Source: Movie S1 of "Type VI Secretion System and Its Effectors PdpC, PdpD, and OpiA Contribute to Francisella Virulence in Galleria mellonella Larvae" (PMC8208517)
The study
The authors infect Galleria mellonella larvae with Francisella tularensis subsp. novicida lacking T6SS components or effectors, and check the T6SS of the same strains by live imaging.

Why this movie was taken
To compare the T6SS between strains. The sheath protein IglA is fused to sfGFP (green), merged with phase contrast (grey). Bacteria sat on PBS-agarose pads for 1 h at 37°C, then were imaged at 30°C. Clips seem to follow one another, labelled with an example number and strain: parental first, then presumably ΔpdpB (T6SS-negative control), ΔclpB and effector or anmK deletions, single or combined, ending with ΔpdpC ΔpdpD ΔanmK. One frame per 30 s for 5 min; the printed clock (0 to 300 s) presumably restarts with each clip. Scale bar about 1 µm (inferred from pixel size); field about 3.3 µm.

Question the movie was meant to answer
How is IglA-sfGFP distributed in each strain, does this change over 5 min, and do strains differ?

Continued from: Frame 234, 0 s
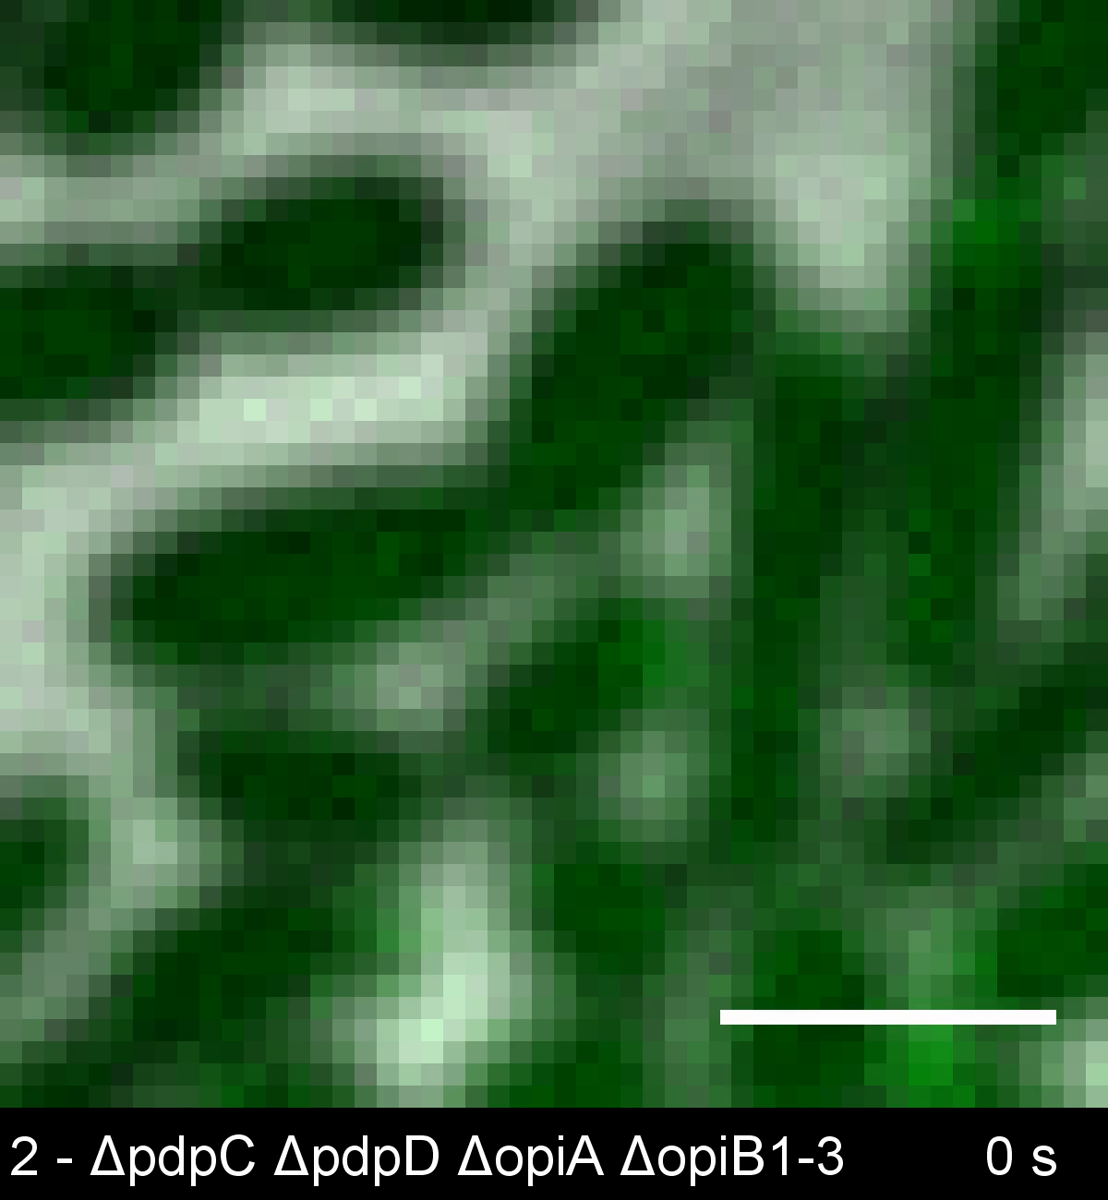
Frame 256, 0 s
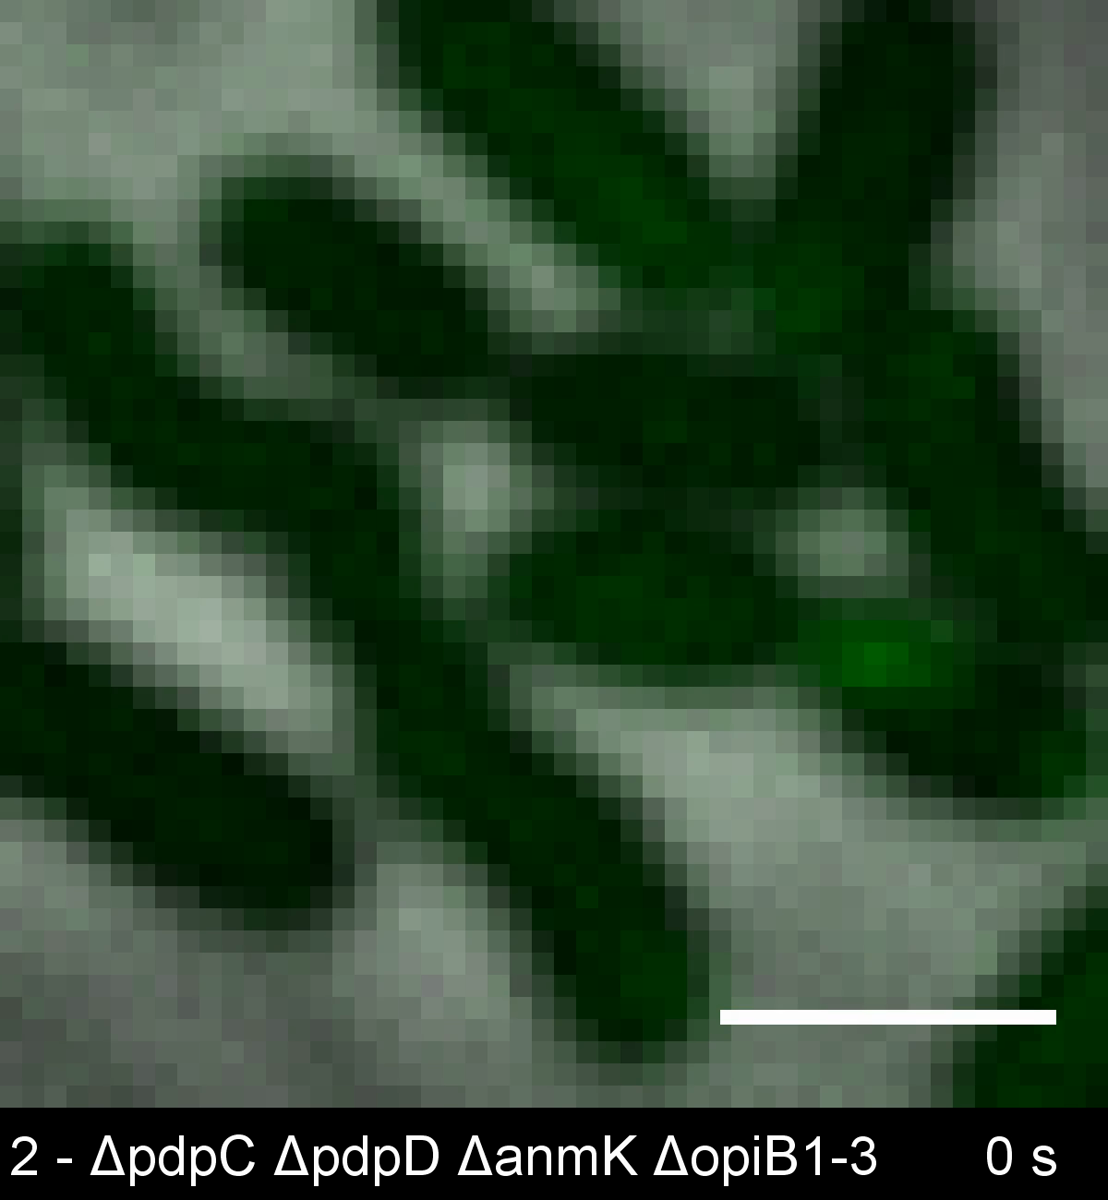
Francisella lacking PdpC, PdpD, OpiA and OpiB1-3 cycles sheaths in cells that began with mostly free IglA. In the second group, one evenly diffuse rod had a polar focus by 90 s that lengthened to about 0.4 µm by 150 s, then became shorter and brighter at 180 s, pressed into the pole of a depleted cell, as expected after contraction. By 300 s the focus had lost most of its excess signal and the cytosol had nearly recovered. A second rod, at the edge of view, had a focus by 120 s, extended it to about 0.5 µm by 180 s, and held a compact, brighter one at 210 s. The weak enrichments at other cell ends neither grew nor elongated, so they were not clear precursors.

Leaving OpiA instead of AnmK also permits assembly and apparent firing. In the first ΔpdpC ΔpdpD ΔanmK ΔopiB1-3 example, a faint polar focus grew into a slanted sheath about 0.5 µm long by 90 s as its cell dimmed. By 120 s it was shorter and brighter against the pole, as expected after contraction, and it dimmed only slowly to 300 s with slight refilling. Another cell kept a weak, unchanging polar focus throughout, perhaps a static cluster; most others stayed diffuse.

The second group starts with one moderate focus at a pole touching a neighbour, in a partly depleted cell, so a sheath is either growing or being dismantled.

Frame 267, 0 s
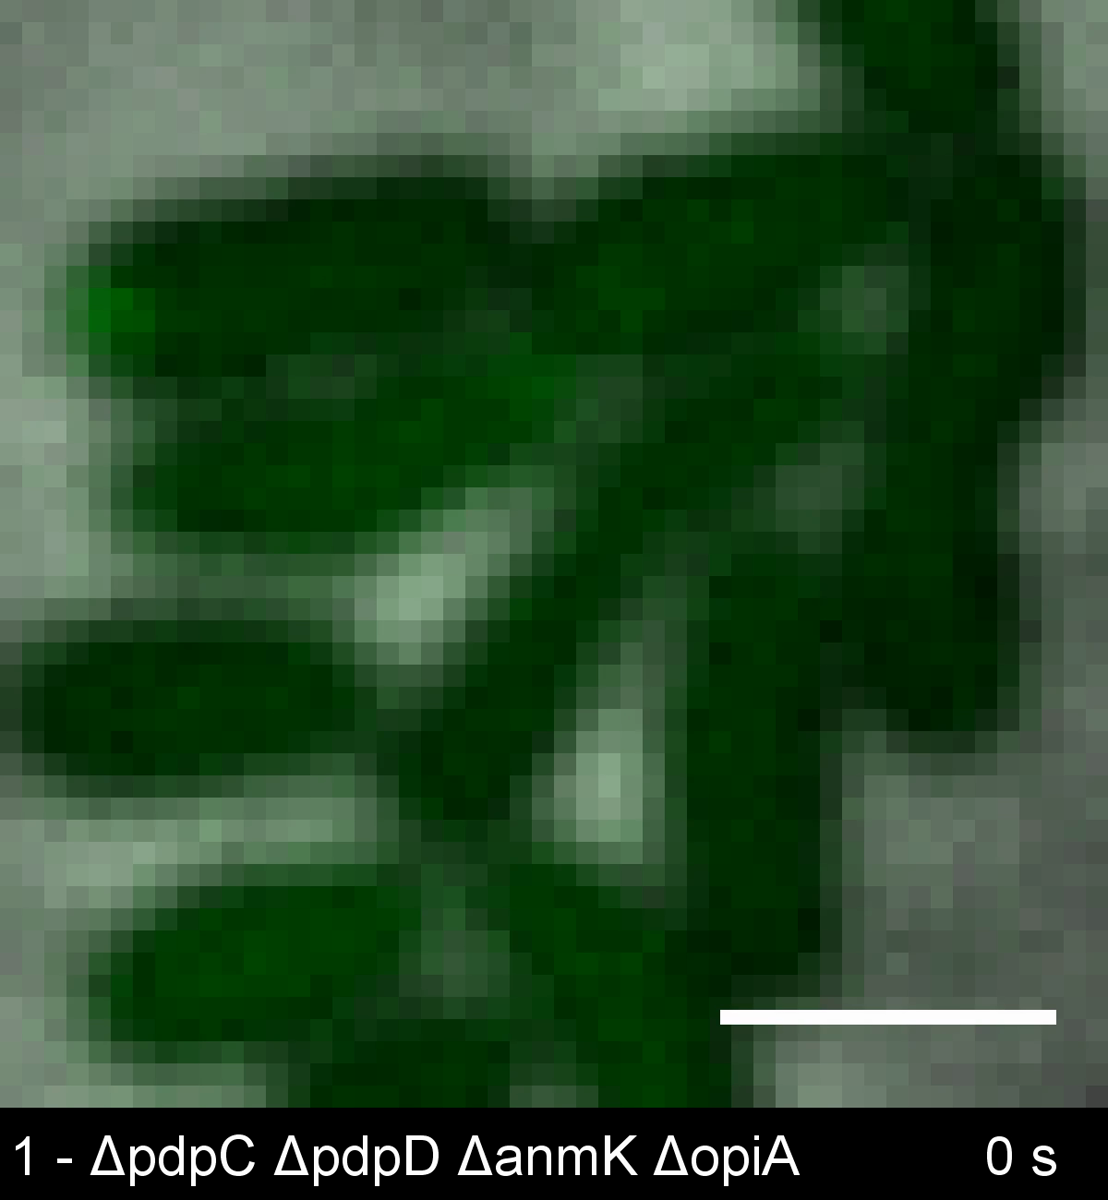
Francisella with only OpiA left of the candidate effectors builds and apparently fires sheaths in several cells of this second group. The moderate polar focus was a growing sheath: it lengthened along its cell to about 0.6 µm by 60 s, crept to about 0.7 µm by 150 s, then by 180 s was a shorter, much brighter focus. Assembly thus took a minute or more, while apparent contraction fell within one 30 s interval. The compact focus lay near mid-sheath rather than back at the starting pole and stayed there undimmed to 300 s, so the sheath may have detached or been anchored along the side.

The bent pair, probably two daughters still in contact, built foci at their outer poles, brightest around 120-180 s and 180-210 s. Both had shrunk and dimmed by 270-300 s, probably ClpB-dependent disassembly, with little clear refilling. A short neighbour began a polar focus at 180 s that was still brightening at 270 s as its cytosol emptied, so firing is not synchronised.

With OpiB1-3 left instead of OpiA, the first ΔpdpC ΔpdpD ΔanmK ΔopiA group starts largely diffuse, with one weak polar focus whose direction is unknown.

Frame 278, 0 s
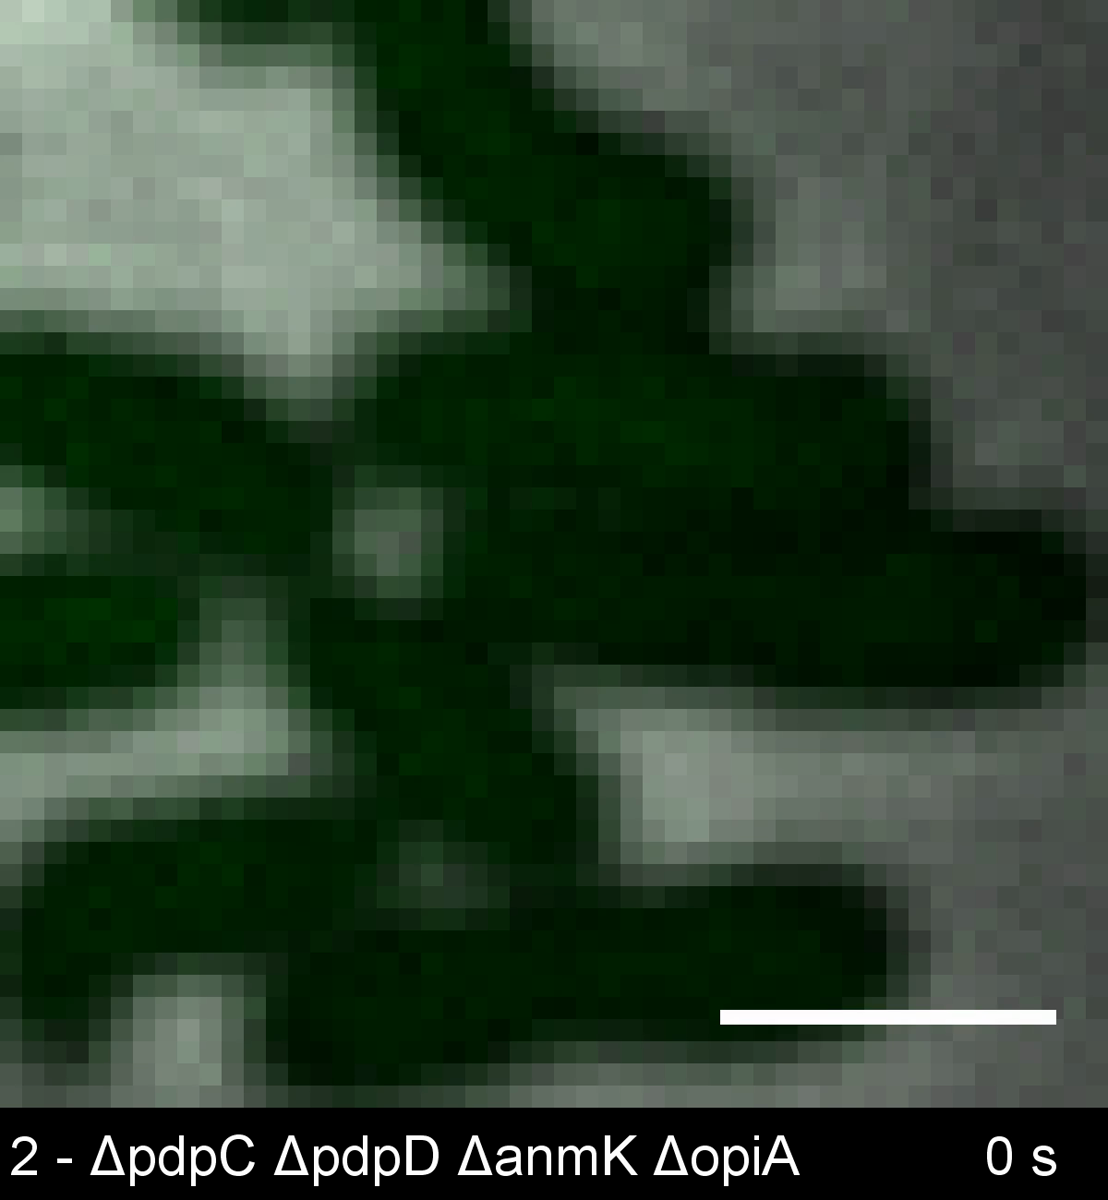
Francisella lacking PdpC, PdpD, AnmK and OpiA, with OpiB1-3 left, runs what looks like one whole sheath cycle within a single cell. The weak polar focus was a growing sheath: IglA extended inward from the pole to nearly 0.5 µm by 90 s, as that rod's cytosol darkened. By 120 s the IglA was a shorter, brighter focus back at the same pole, as expected for contraction toward a polar baseplate. It stayed bright to 180 s, then dimmed and had nearly gone by 270-300 s while the cytosol refilled to at least its starting level, probably ClpB releasing subunits for reuse. Disassembly thus took about 2 min, so none of the missing effectors seems needed for recycling.

The rod below had a slight enrichment at its inner pole that brightened only gradually, mainly after 210 s, without elongating, perhaps the slow start of another sheath. Most other cells stayed diffuse.

The second group starts evenly dim without a focus, so its IglA is apparently unassembled.

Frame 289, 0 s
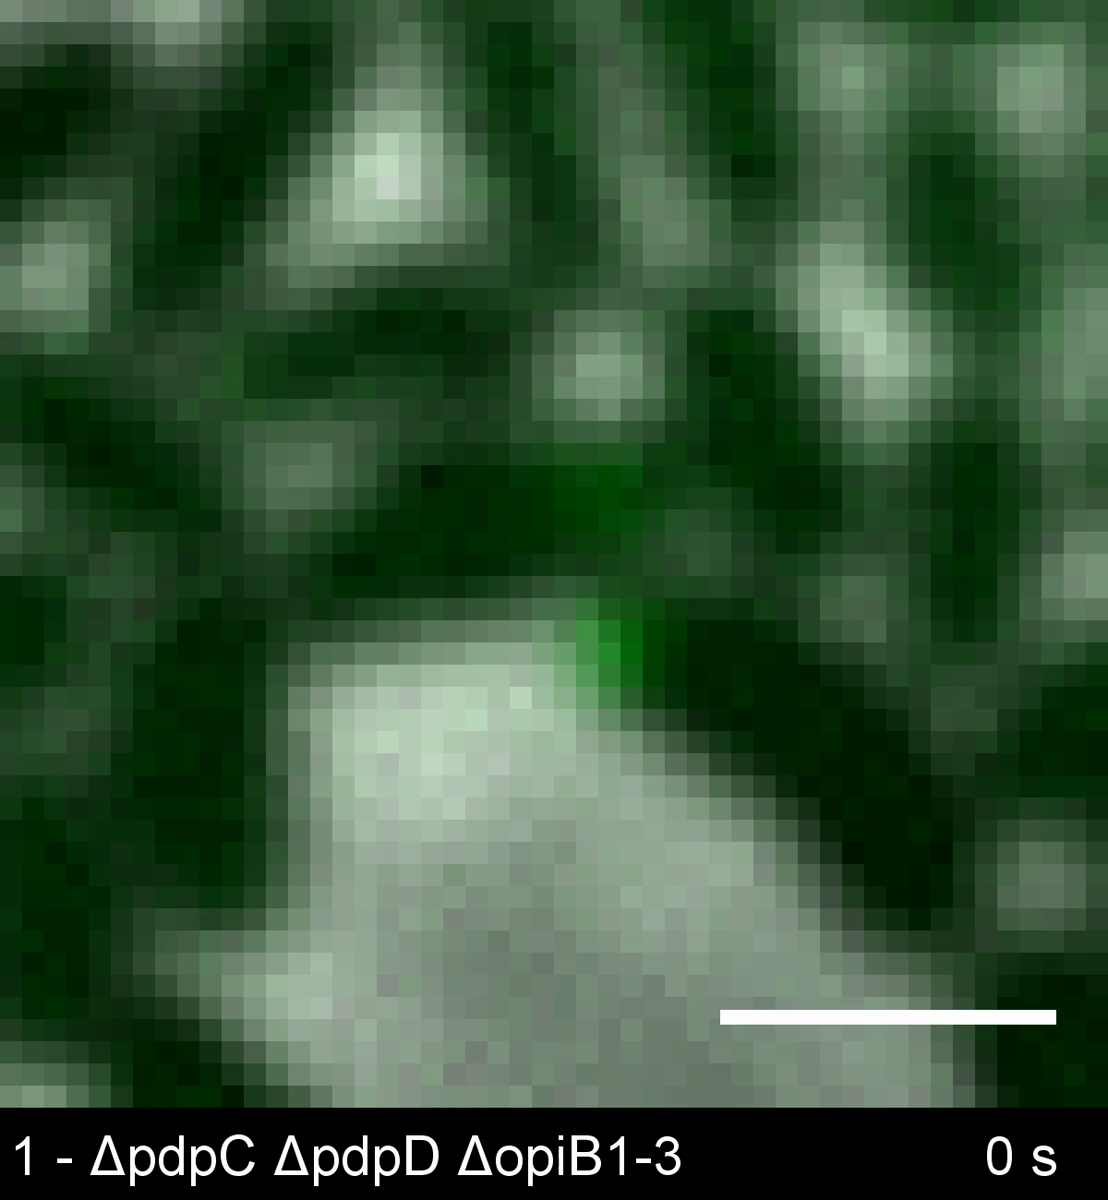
Francisella lacking PdpC, PdpD, AnmK and OpiA builds a sheath and apparently fires it again, this time in a cell that began with only free IglA. That rod was still diffuse at 60 s, nucleated a faint spot near its outer pole by 120 s and a clear focus by 150 s. By 210 s the sheath had extended inward to about 0.6 µm while the cytosol darkened, so most growth took roughly 90 s. At 240 s it was a shorter, brighter focus back near the starting pole, as expected for contraction toward a polar baseplate. By 300 s the focus was small and dimmer and the cytosol had begun to refill, probably early disassembly. The neighbours stayed diffuse.

The first ΔpdpC ΔpdpD ΔopiB1-3 group, which keeps AnmK and OpiA, starts with a bright IglA focus at one rod's pole and a depleted cytosol, so much of its IglA is probably already in a sheath, growing or contracted. The adjacent rod has a weaker enrichment at its facing end, perhaps an earlier or later stage.

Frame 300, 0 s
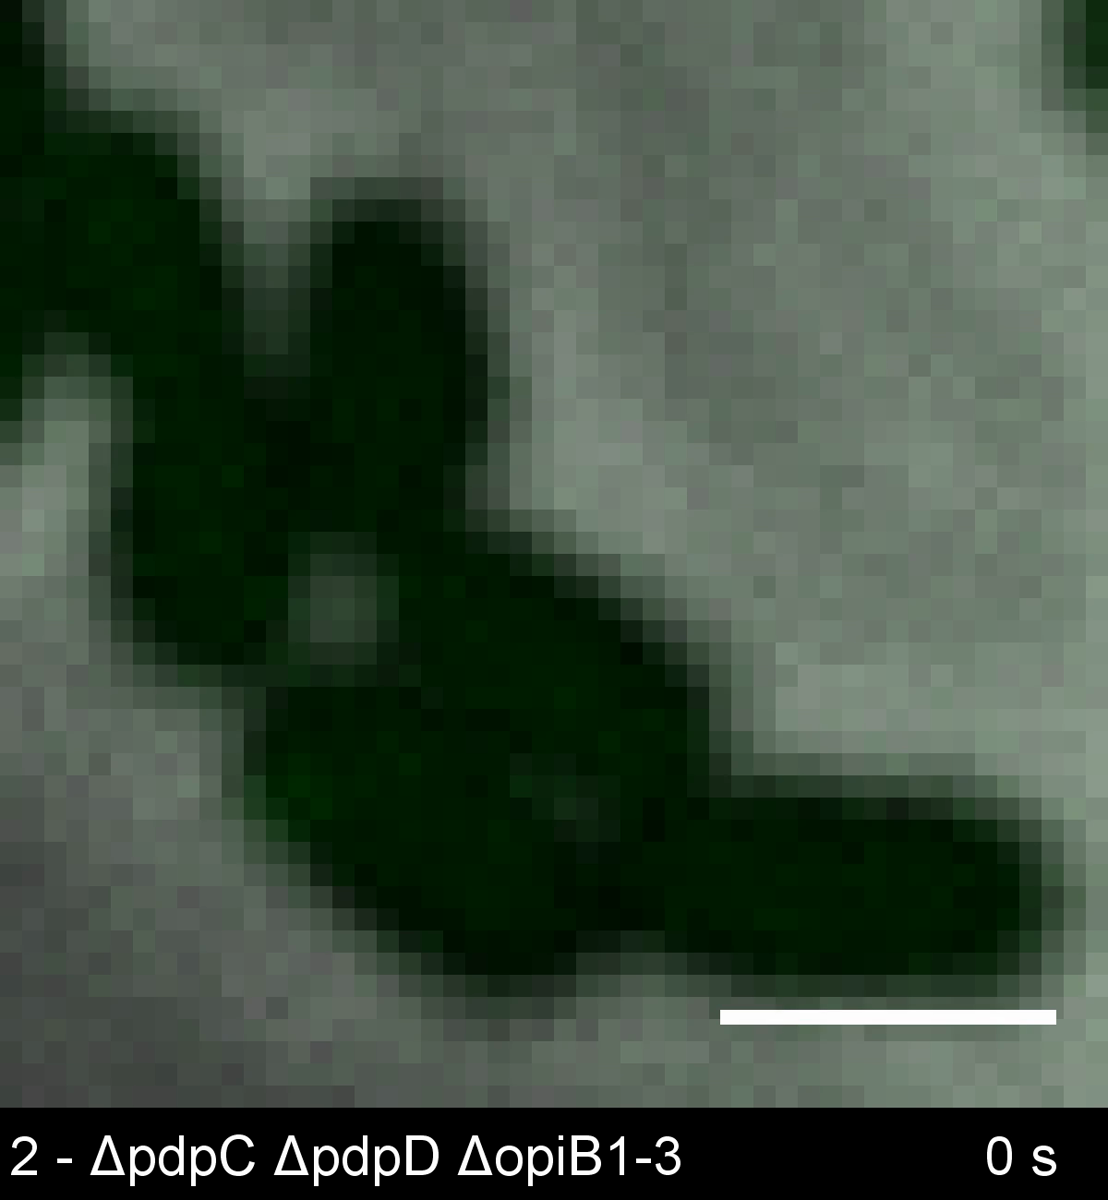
Francisella lacking PdpC, PdpD and OpiB1-3 shows the late and early halves of the sheath cycle in two touching rods, so the cycle runs with AnmK and OpiA as the only candidate effectors left. The bright polar focus was a late stage: it dimmed by 60 s and was nearly gone by 90-120 s while that rod's cytosol refilled, probably ClpB returning IglA to the free pool. The adjacent rod was at an earlier stage. Its weak enrichment lengthened to about 0.6 µm by 60 s and 0.8 µm by 90 s in a darkening cytosol, then within 30 s was just over half that length and much brighter. By 150-180 s it was a compact focus at the facing pole, as expected for contraction toward a polar baseplate. It faded from 180 s and was almost gone by 270-300 s as the cytosol refilled. A rod at the edge of view began a new focus at 270 s.

The second group starts nearly evenly dim, with only slight enrichment at one pole of the lower rod, so most IglA is probably unassembled.

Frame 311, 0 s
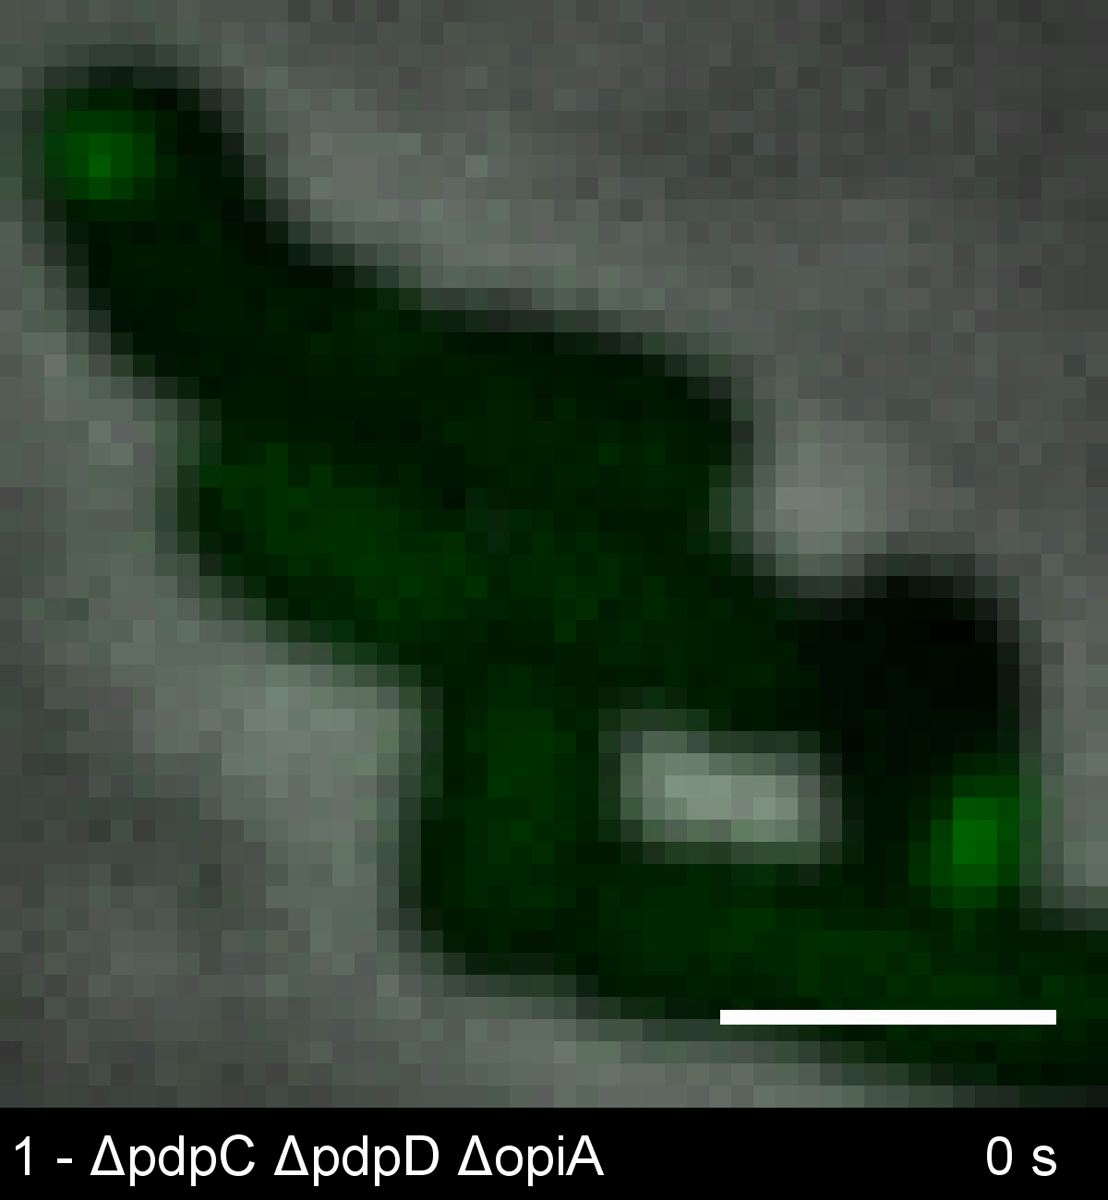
Francisella lacking PdpC, PdpD and OpiB1-3 runs a complete sheath cycle from free IglA within one clip. The rod at the end of the second group was still diffuse at 60 s, nucleated a faint focus at its outer pole by 120 s and extended it inward to about 0.75 µm by 210 s, emptying the opposite half of its cytosol. At 240 s the IglA was a shorter focus, half again as bright, nearer the starting pole, as expected for contraction toward a polar baseplate. By 270 s only a small, weak focus remained and by 300 s it was gone, with the cytosol back at its starting level. Disassembly took about 60 s, among the fastest in the series, and is probably driven by ClpB. The lower rod's slight enrichment never grew, and its neighbours stayed diffuse.

The first ΔpdpC ΔpdpD ΔopiA group, which keeps AnmK and OpiB1-3, starts with polar foci in two cells. The short rod's cytosol is nearly empty, so most of its IglA is probably in a sheath of unknown stage, while diffuse neighbours hold free IglA.

